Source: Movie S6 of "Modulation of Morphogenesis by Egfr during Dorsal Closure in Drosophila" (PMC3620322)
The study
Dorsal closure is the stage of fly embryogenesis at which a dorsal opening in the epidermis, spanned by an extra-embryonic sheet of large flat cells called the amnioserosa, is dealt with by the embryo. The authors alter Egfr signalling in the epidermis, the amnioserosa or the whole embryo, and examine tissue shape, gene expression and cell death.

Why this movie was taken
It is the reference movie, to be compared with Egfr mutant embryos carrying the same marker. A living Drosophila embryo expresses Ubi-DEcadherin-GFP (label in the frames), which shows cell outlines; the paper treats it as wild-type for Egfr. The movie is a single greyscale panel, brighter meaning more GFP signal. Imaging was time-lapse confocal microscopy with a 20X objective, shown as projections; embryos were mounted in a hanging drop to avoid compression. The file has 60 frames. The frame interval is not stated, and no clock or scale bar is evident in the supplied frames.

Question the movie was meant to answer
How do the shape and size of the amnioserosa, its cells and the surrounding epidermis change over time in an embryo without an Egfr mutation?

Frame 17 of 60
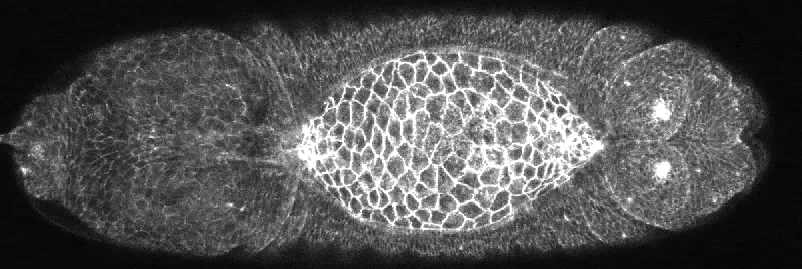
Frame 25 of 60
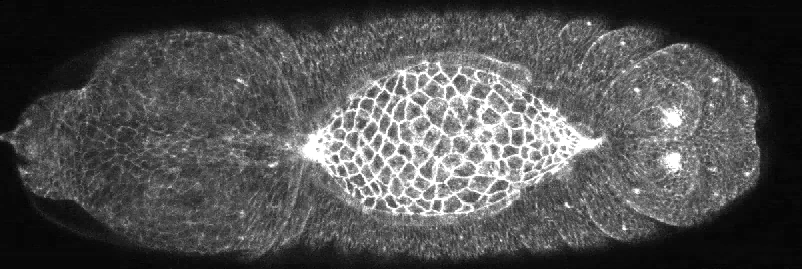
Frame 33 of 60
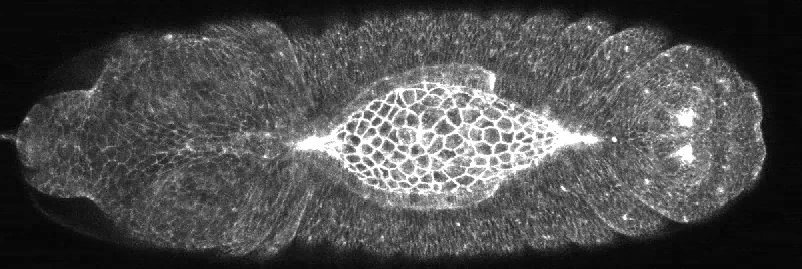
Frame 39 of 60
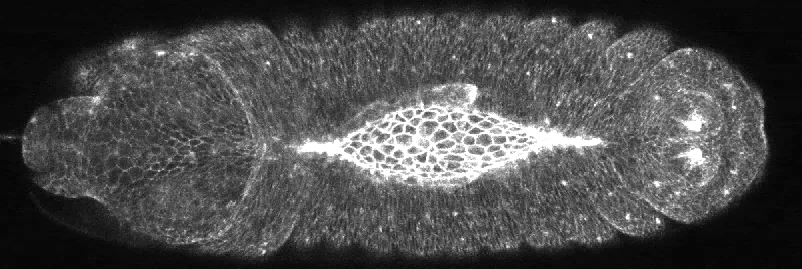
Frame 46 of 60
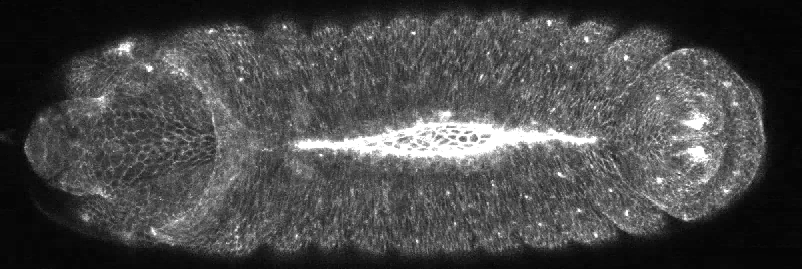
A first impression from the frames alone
The crescents are lopsided along the body axis: tapered in front, stepped behind, and erased from the tail forward. Seen: each crescent tapers smoothly anteriorly but ends posteriorly in a step, and the two steps lie at about the same axial level around frames 29-34. On the larger side the end is blunt and very bright, and it travels steadily forward until it is a spot beside the band at frames 46-48. No matching step sweeps back from the front. Established: epidermal overlap of peripheral amnioserosa would not by itself require such a polarised shape. Inference: the epidermis may release or cover peripheral amnioserosa in a posterior-to-anterior wave starting at a fixed segmental level, with the bright end being folded, junction-rich amnioserosa edge. Gut or yolk pushing up behind one level is an alternative. The notes mention the blunt lobe moving forward but not the paired axial level or the one-way direction.

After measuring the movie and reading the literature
Tucked-under fold retreats forward during embryo closure
In one fly embryo closing its back, a dim strip, probably the temporary covering tissue showing through from under the skin, ends abruptly at nearly the same body level left and right, and shrinks mainly forward from the tail end until it is gone.

First, what could not be tested: there are no optical sections, no segment marker and no separate tissue labels, so the crescent's depth, identity and cause are inferred. The strong paired step is seen in 1 of 3 closing embryos.

In dorsal closure the epidermis advances over the amnioserosa (AS), which contracts and ends up inside. In wild-type movie S6 a dim crescent lies outside the clear AS grid on each flank. It tapers in front and ends behind in a step. The upper step moves from x=550 in frame 23 to 489 in frame 36 and 465 in frame 42. In 7 of 7 frames from 28 to 34 the shallower lower step lies within 2-8 pixels of it. Earlier the two differ by 10-21 pixels, and after frame 34 the lower one cannot be traced. From frame 24 to 36 the step moves 54 pixels forward while tracked epidermal and AS patches move between 1 pixel backward and 14 forward. From 36 to 42 the step moves 24 and the nearest patch 18, so late movement is largely shared. That patch overlapped the crescent. In frames 40-46 the remnant shortens from the front as well, so 'one-way' is only true earlier.

The best reading is AS bulging or folded under the epidermis and seen through it. Epidermal striations continue over it. In S7, with AS-driver GFP, a crescent with dim large nuclei is continuous with the AS on the visible flank, gains a bright rim and shrinks to a patch. That driver also marks other cells. In S1, with the same cadherin marker, a faint crescent with a weak posterior shoulder appears on one flank and none on the other. A lopsided crescent on at least one flank is thus seen in 3 of 3 embryos, by eye in two. Gut or yolk sac as the crescent itself is the main rival; tilt probably shapes the left-right inequality.

Why it empties from behind is unknown: posterior closure or yolk pushed forward would both fit. A fixed segmental level is not supported.

The source paper prints the lobe in Fig. 2K, and faintly in 2J, without comment in what I read. The nearest paper opened is a review describing AS internalisation under the epidermis; Megaselia serosa also bends inward. Neither passage describes a lateral, forward-moving step. Searches were limited to open titles and abstracts. I regard it as an undescribed detail of a familiar process. Sections through the step in several embryos, with separate AS, yolk and gut labels, would decide it.

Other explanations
1. Midgut or yolk sac deep to the epidermis, the step being its posterior limit (22%). For: both flanks at one level, movement independent of surface tissue at first. Against: it hugs the AS edge, has a sharp lateral border where a gut sheet should continue (inference), and S7's AS-driver signal. Gut or yolk could also position the step if the crescent is AS. 2. Epidermal fold alone (6%). Against: undistorted stripes over it; S7. 3. Tilt/optics as the whole explanation (7%). For: crescent width differs between flanks, and one flank lacks it in S1. Against: both flanks in S6, movement relative to tissue. 4. Patterned release starting at a fixed segment (5%). No evidence.

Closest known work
Nearest: PMC9574642 (opened, passages), a review: AS remnants are internalised beneath the fused epidermis, and dorsal epidermal cells increase contact with peripheral AS cells. Same: AS ends up under epidermis. Left as new: lopsided crescent with a forward-moving step, paired in 1 embryo. PMC5851697 (opened, passages): Megaselia serosa bends inward and is internalised into yolk; differs in species, tissue and midline position. PMC3208594 (opened, passages): same marker, no crescent in passages seen. PMC3722180 (opened, passages): AS-yolk adhesion only. PMC9148979 (opened): no match for the words searched. Eight searches covered open PMC titles and abstracts only.

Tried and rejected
Whole-embryo drift: rejected by patch tracking, though movement after frame 36 is largely shared with nearby epidermis. Repeated/spliced frames: smooth track by eye, not formally tested. Rim brightness as junction density: display saturates. Crescent-width kymograph: failed. Automatic step positions after frame 42 (upper) and 34 (lower): tracer jumps, dropped. Fixed segmental level: not supported. Strictly one-way loss: rejected for frames 40-46. Bilateral pairing as general: not supported by S1.

